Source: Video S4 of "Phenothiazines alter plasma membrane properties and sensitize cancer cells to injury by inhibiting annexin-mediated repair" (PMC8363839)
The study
The authors examine how phenothiazine drugs, mainly trifluoperazine (TFP), affect membranes and annexins, proteins that bind anionic phospholipids in the presence of calcium and take part in plasma membrane repair. They use cancer cells, simulations and artificial membranes.

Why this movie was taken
It shows a cell-free model of membrane with free edges. Flat lipid bilayer patches (POPC/POPS 9:1) lie on a continuous primary bilayer supported on mica, in buffer with 2 mM calcium at 22 °C. The grey signal is the lipid dye DiD, which marks membrane, seen by epifluorescence; protein is not shown in this channel. Recombinant human annexin A4 and 15 µM TFP are added; the methods say annexin is added after TFP. The exact times of addition are not given for this movie, and the bright spots are not identified. Single panel; printed clock in min:s, from 00:00 to 09:54. Scale bar 50 µm.

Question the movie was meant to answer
What happens, if anything, to the shape, edges and area of the membrane patches over time with annexin A4 and TFP present?

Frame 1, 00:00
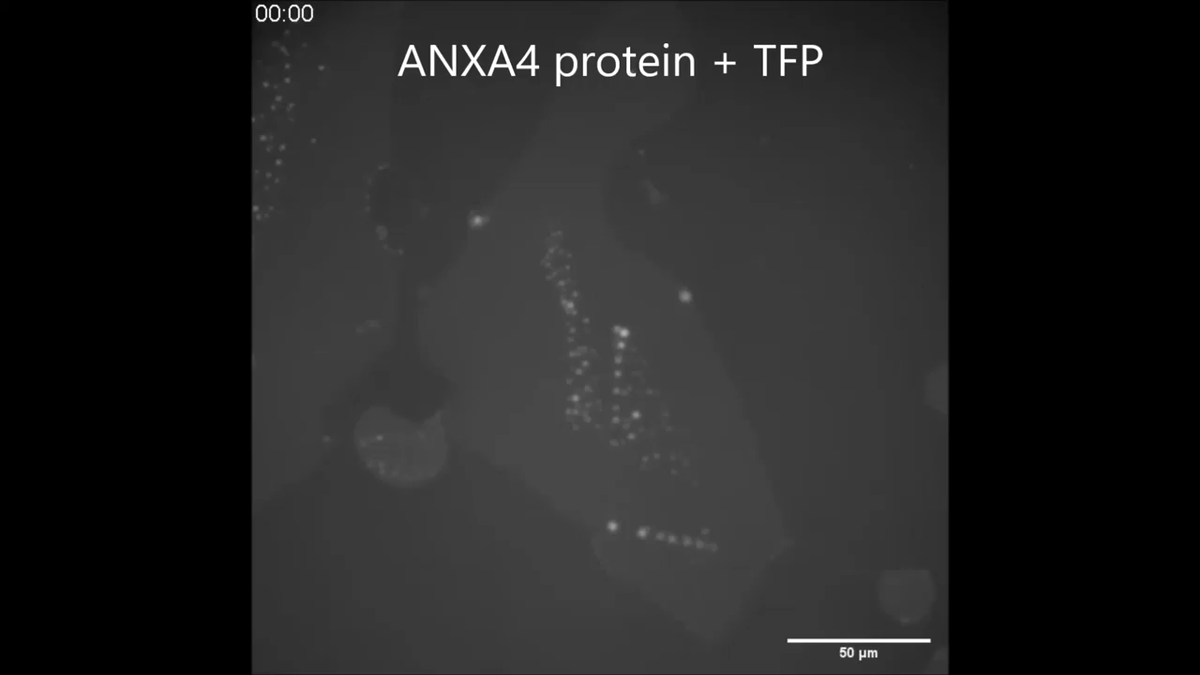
This is a cell-free stand-in for a torn plasma membrane: fluid secondary bilayer patches rest on a continuous mica-supported bilayer, and their open borders play the part of wound edges. A tenth of the lipid is phosphatidylserine, whose negative charge lets annexin A4 dock through calcium. In other work, annexin A4 assembles into trimers, bends membrane and makes free edges curl and roll. TFP, a cationic amphiphile, is expected to insert among the lipids and could alter packing, charge and annexin binding. The experiment asks whether the edges still respond with both present.

At the start, the central patch lies spread out, roughly 200 µm long, with even DiD signal slightly above the surrounding primary bilayer, as expected for one bilayer on another. Its border has broad curves and angular corners without a continuous bright rim, so no thick roll of membrane has accumulated there. Smaller, rounder patches lie nearby, one brighter, perhaps because it has extra layers. Rows of DiD-rich spots in the central patch show local excess membrane, possibly attached vesicles or small blisters; whether TFP caused them cannot be told. Annexin is invisible here, so its binding can only be inferred from later membrane movement.

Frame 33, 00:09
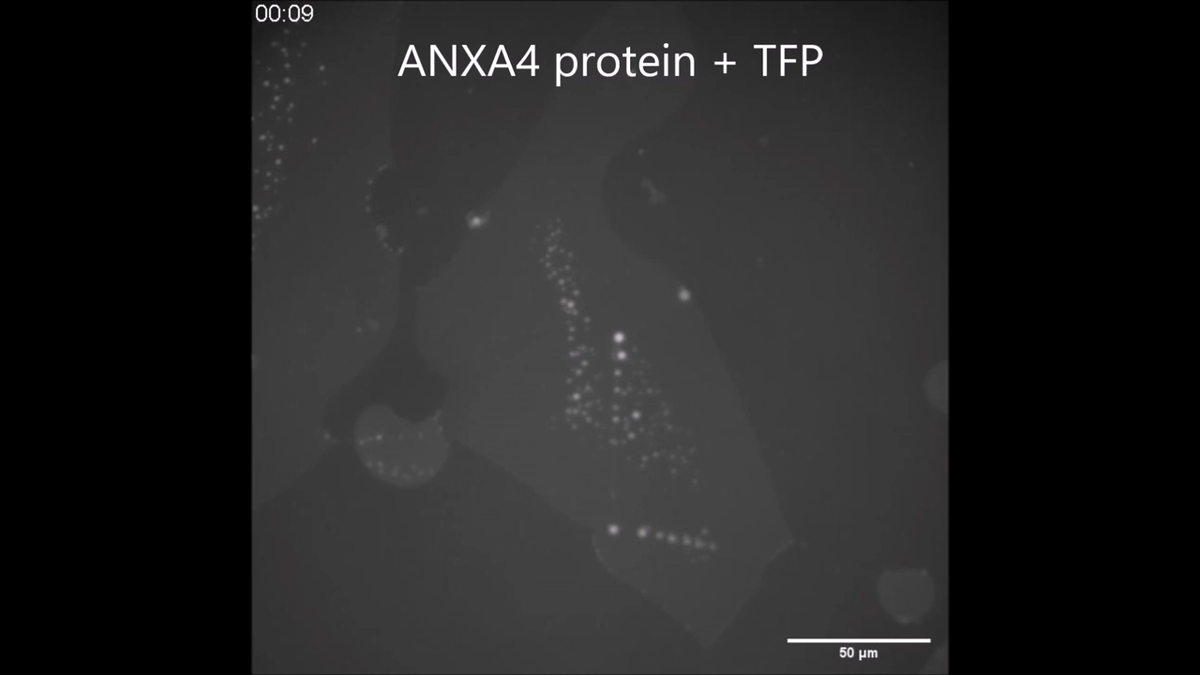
The free edges have not yet responded: the central patch and its smaller neighbours keep their outlines, with no measurable retraction and no thick DiD-rich roll. Fine DiD-rich beads do line some borders, at the lower-left lobe, the right corner and the left neighbour's edge, so a little excess membrane already sits there. Either annexin A4 has not yet reached or organised on the membrane, or its binding has not yet produced enough curvature to move an edge. Nine seconds cannot tell delay from inhibition by TFP.

The excess membrane inside the central patch is rearranging, however. At the upper end of the middle row, two touching DiD-rich spots become one by about 00:04, and the next two merge by about 00:06. Meanwhile a faint thread linking the lower row to the foot of the middle row comes free at its lower end and shortens upward. The middle row is therefore probably a beaded lipid tubule contracting from both ends, its beads fusing as it shortens; nothing here identifies annexin as the driver. Many finer spots appear only as the video's coarse opening compression clears, so they are not evidence for new blistering.

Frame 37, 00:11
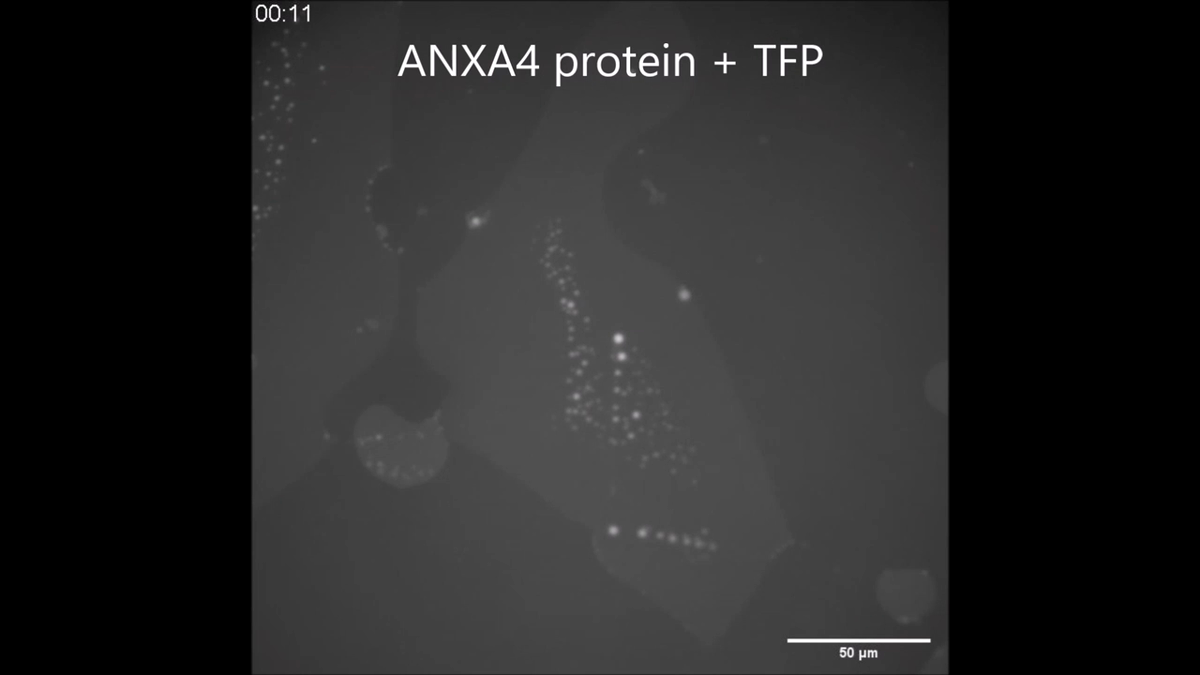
The borders hold still over these two seconds: the central patch keeps its corners and curves, and neither it nor its neighbours retract or gather a DiD-rich roll. What continues is the shortening of the thread below the middle row, whose free end climbs by about 2 µm, while the two merged spots at the row's top creep down by less than 1 µm. Membrane under tension along a tubule would move this way. Closely neighbouring spots in the adjacent row stay unfused, so closeness alone does not cause joining, probably because local adhesion holds each one.

Patches and bare primary bilayer brighten abruptly by the same amount, about a tenth of the signal. An equal rise everywhere adds no membrane and more likely comes from stray light or from dye in the fluid above. It may mark the moment a reagent was added: in the same study's annexin A4 movie without TFP, a similar step comes more than a minute before the edges roll. That timing is a guess, but if it is right, annexin A4 has had almost no time to act yet.

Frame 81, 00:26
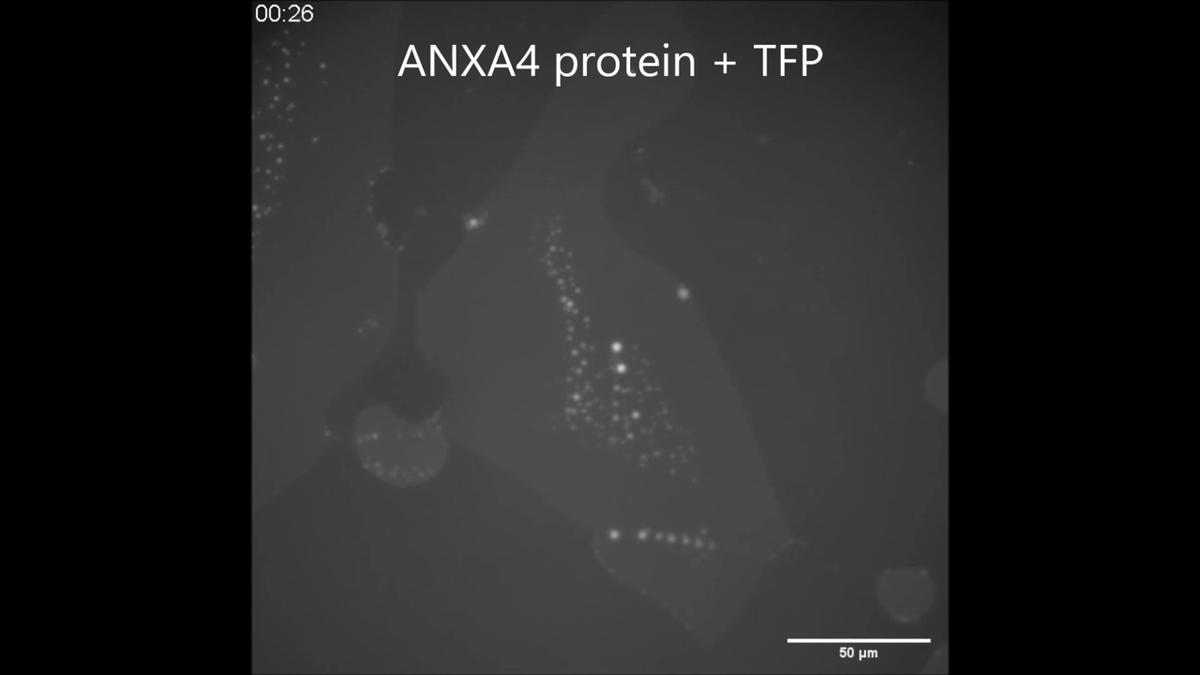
The excess membrane of the central patch's middle row is drawing together from both ends, while the patch itself stays spread. From below, the free end of the thread climbs at about 1 µm/s, covering some 15 µm to reach the row's foot. From above, the two large DiD-rich spots travel down the row by about 3 and 4 µm. The leading one reaches the next small spot at about 00:17, and by 00:20 the two are one brighter, round structure, which keeps moving toward the next spot in line.

Most small spots elsewhere hold their positions, so bulk lipid flow or stage drift cannot explain this travel. A lipid tubule shortening under tension explains it best: its ends pull inward and sweep the beads along the line into larger ones. Blisters that unbind membrane ahead and reseal it behind are a weaker alternative, because they would not account for the thread.

The free borders show no measurable retraction or thick roll. The beads along the lower-left lobe and right corner are no stronger than before, so they are not yet edge gathering. Annexin A4's contribution remains unproven.

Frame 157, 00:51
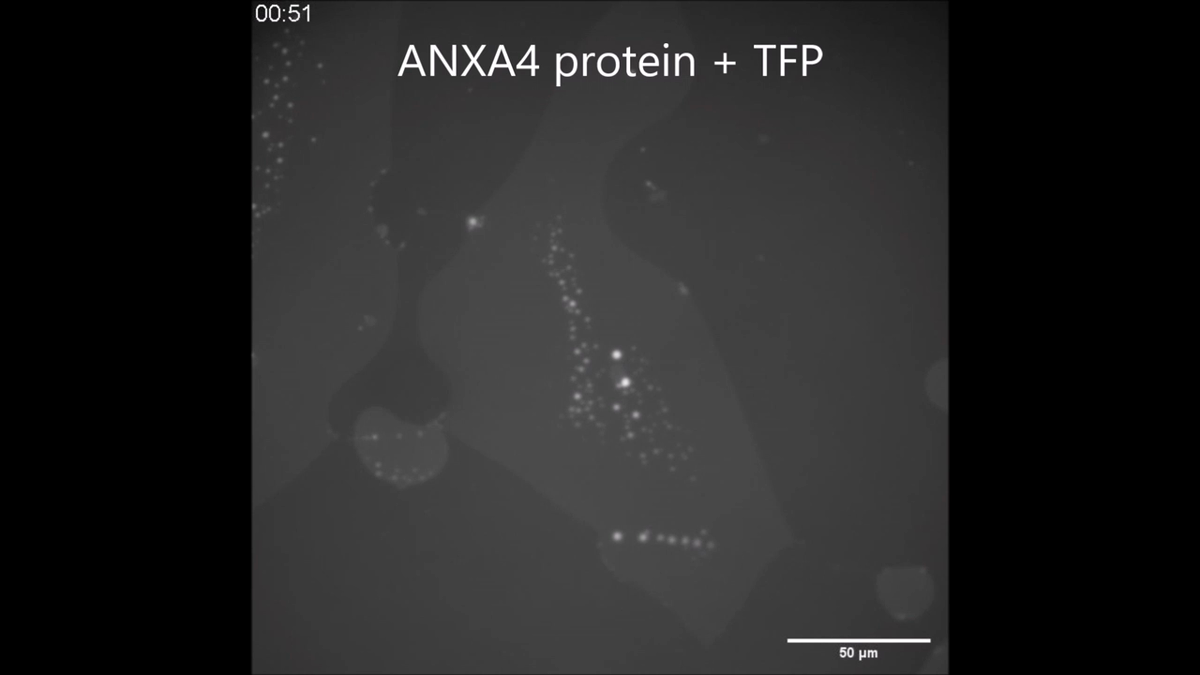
The free edges have begun to move: where the central patch faces its left neighbour, the two borders draw apart, widening the narrow gap from roughly 6.5 to 8 µm, and the lower-left lobe pulls in by about 1.5 µm. Small spots inside the patch shift by less than 1 µm, so stage drift cannot explain opposed borders separating.

This would fit annexin A4 starting to bend or tighten the edges, but ordinary edge tension or TFP loosening adhesion could also do it. No thick DiD-rich roll has formed, and the beads along the right corner fade rather than grow, so the mode of retraction is unresolved. The membrane deposit on the right border shrinks and dims, perhaps by flattening into the patch or detaching.

Inside, the middle row keeps closing up from both ends. The retracting thread sweeps into the spots at the row's foot and becomes one brighter bead by about 00:34. From above, the leading large spot travels about 5 µm and touches another small one, the trailing one about 3 µm. Both ends converging supports a single shortening tubule.

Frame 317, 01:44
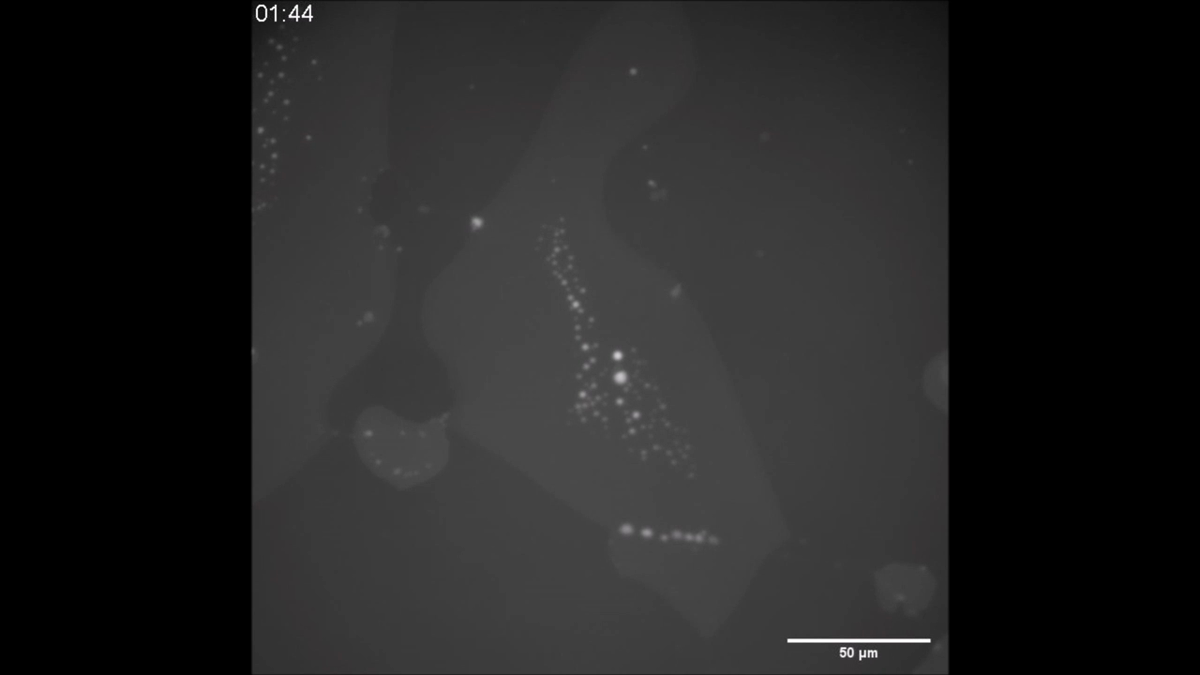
The central patch is now contracting over several fronts. The gap to its left neighbour widens from about 8 to 11 µm, the lower-left lobe and lower tip each pull in by roughly 3 µm and the right-hand corner by 1-2 µm, while the concave bay near the neck hardly moves. The right-border deposit persists and rides inward with the edge, so detachment, which I suggested earlier, is unlikely.

Left-hand and right-hand spots inside the patch both shift inward, by about 1 µm, and the left neighbour's spots move away from the gap by 1-2 µm. Pure rolling would leave the interiors in place, so the sheets themselves are probably sliding or shrinking, perhaps because annexin A4 pulls membrane together or TFP loosens adhesion. No DiD-rich roll forms.

The small lower-right patch changes most. The bright knot on its lower border is drawn about 6 µm inward, and the border follows it as a notch, so a local pull at the knot is reshaping this edge. The patch at the right margin gains a brighter inner zone, probably extra membrane.

The leading large spot absorbs its small contact by about 01:17, then lies nearer the trailing one.

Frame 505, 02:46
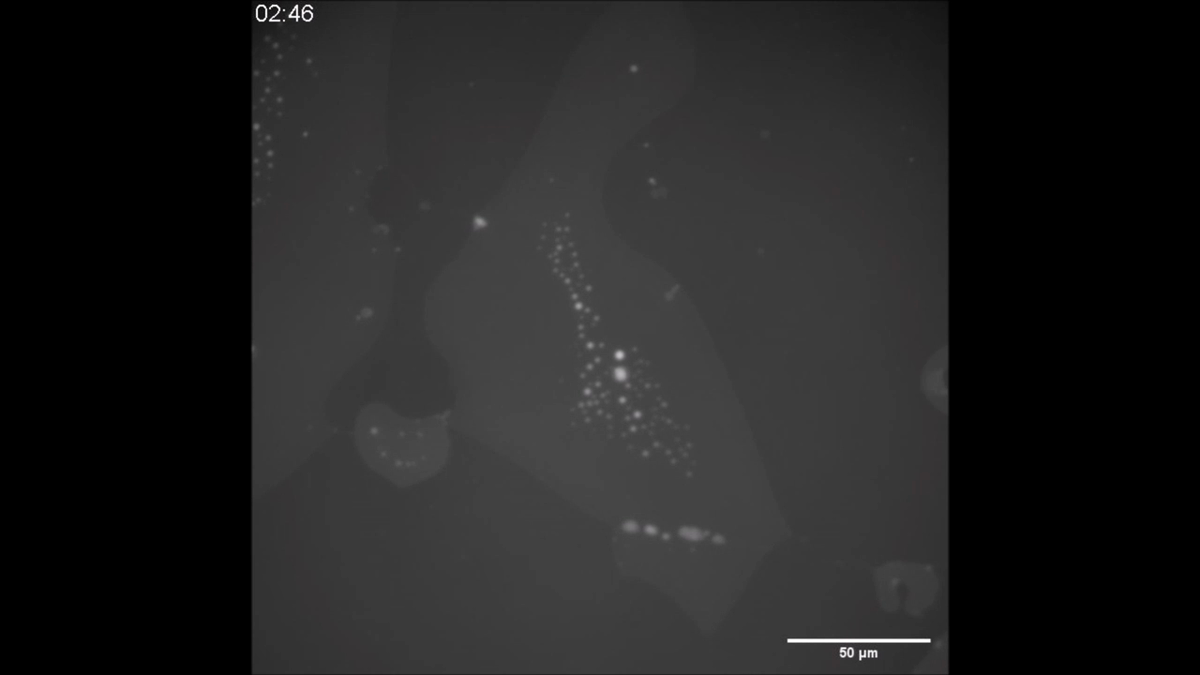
The most striking change is in the smallest patches. In the lower-right one, the bright knot is pulled almost 5 µm further inward and the notch behind it becomes a narrow cleft, open by about 02:14 and widening at its head by 02:46. The patch at the right margin opens a dark centre inside its brighter inner zone. Both add border, so edge tension alone should oppose them. Membrane must be pulled locally, with the knot and the bright zone as likely gathering points; annexin A4-driven bending or contraction, or weakened adhesion, could supply the pull. Annexin cannot be seen, and no thick DiD-rich roll marks the mechanism.

The central patch keeps contracting, but modestly. The gap to its left neighbour widens by about 2 µm, mostly as the neighbour's border recedes, and the lower-left lobe retracts about 1 µm, while the right corner moves less than 1 µm. Left-hand interior spots again shift inward by about 1 µm, supporting sliding of the sheet.

In the lower row, neighbouring structures join from 01:54, forming one broad, elongated body by about 02:25 that has not rounded up by 02:46, unlike the earlier mergers.

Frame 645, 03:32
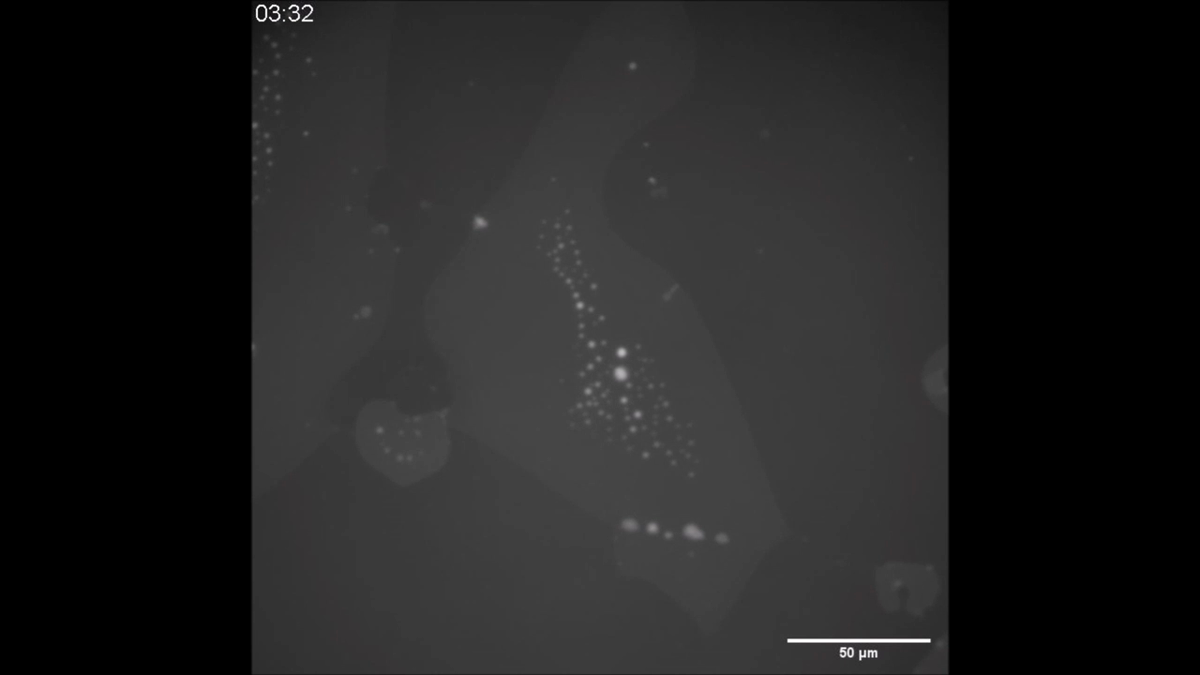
Border retraction has nearly stalled, while excess membrane inside the patches keeps rearranging. The central patch's right corner and lower tip move by less than 0.5 µm, and the gap to its left neighbour stays near 13 µm. The lower-right patch keeps its cleft without deepening; its knot even slips back by almost 1 µm. The driving tension is probably now opposed by adhesion or pinning. No continuous DiD-rich roll forms, and annexin A4's part stays inferred.

Spots on the right of the upper row move toward the patch's middle by nearly 2 µm, and the two large spots separate slightly. Such local shifts are larger than any border movement, so blisters or beads can move individually as adhesion zones between them rearrange. In the small left patch, the lower spots draw inward by almost 2 µm, more than its outer border does, and faint DiD-rich dots appear from about 03:05 in the dark hollow it borders. Membrane is therefore starting to reach beyond this patch's notch.

In the lower row, the broad body becomes more compact and its right-hand neighbour stands clear. Slow relaxation after joining therefore continues even with the edges almost still.

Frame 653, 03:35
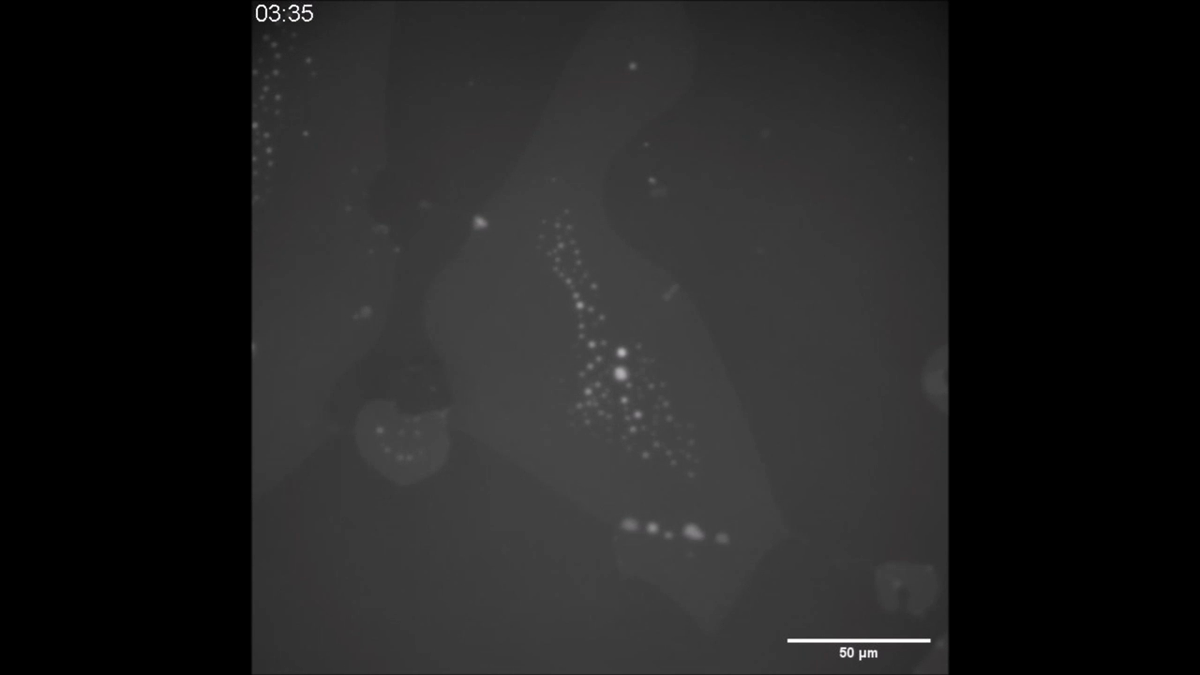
The patch membrane did not visibly reorganise over these three seconds. The spots soften and seem to run together at 03:34, but that is a brief loss of focus, not coalescence: the same separate structures are back in the same places by 03:35. The two large spots still stand apart without fusing, and the broad body in the lower row is still elongated, so its rounding takes much longer than seconds. The free borders, the gap to the left neighbour and the cleft in the lower-right patch also hold their positions, and no DiD-rich roll forms.

This fits adhesion and pinning still balancing whatever tension acts on the edges, though at the recent slow rate three seconds of retraction would be too small to see. Annexin A4 and TFP therefore gain no new evidence for or against a role here.

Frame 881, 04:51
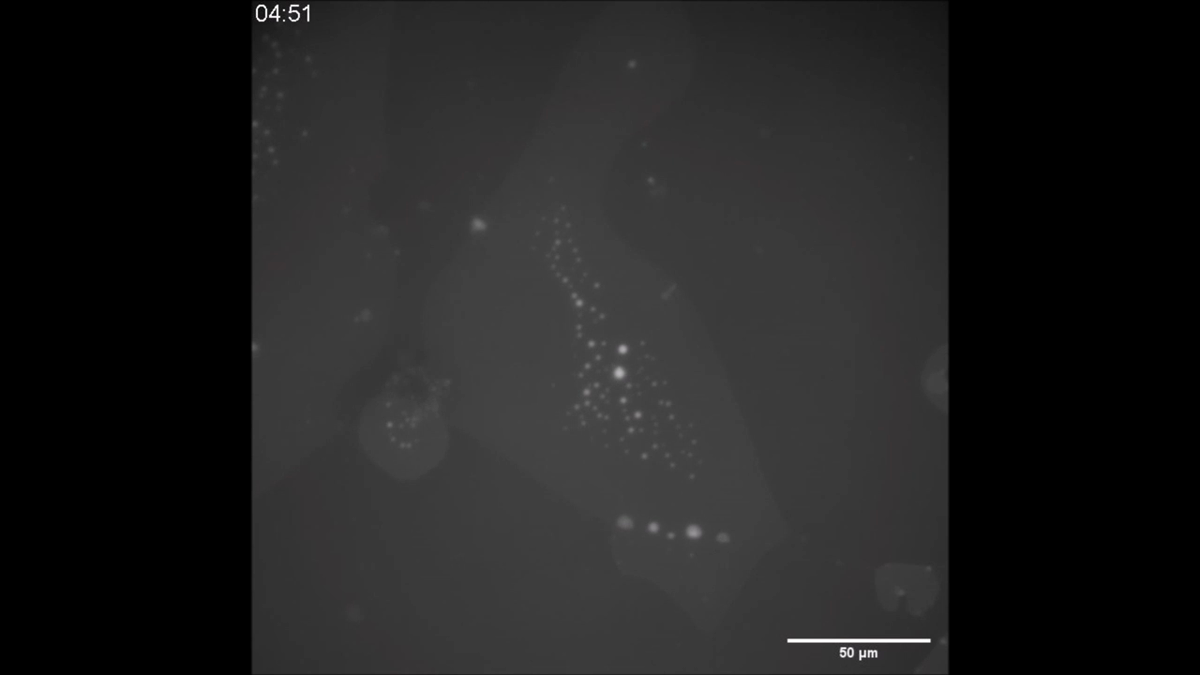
The small left patch is now the most active membrane, extending into its notch. DiD-rich dots multiply in the dark hollow from about 04:00, and the notch's once clear border breaks into a dotted zone by 04:51. Older left-hand and lower spots are drawn toward the notch by about 4 µm, mostly after 04:25, and the left and lower borders follow by 1-2 µm. Membrane is probably being pulled into the notch, where it spreads and crumples into small folds or vesicles. Annexin A4-driven bending or bridging could do this, as could TFP-driven destabilisation; this channel cannot separate them.

Elsewhere the earlier opening starts to reverse. In the lower-right patch, the bright knot at the cleft's head backs out by about 3 µm and the cleft shortens behind it, and the dark centre of the right-margin patch shrinks. The lower part of the main gap narrows by about 2 µm, because the left neighbour's border re-advances. The pull that opened these edges is probably fading, letting edge tension and renewed spreading win.

The broad body in the central patch's lower row has rounded, confirming slow relaxation after joining. The two large spots still do not fuse, and no continuous edge roll forms.

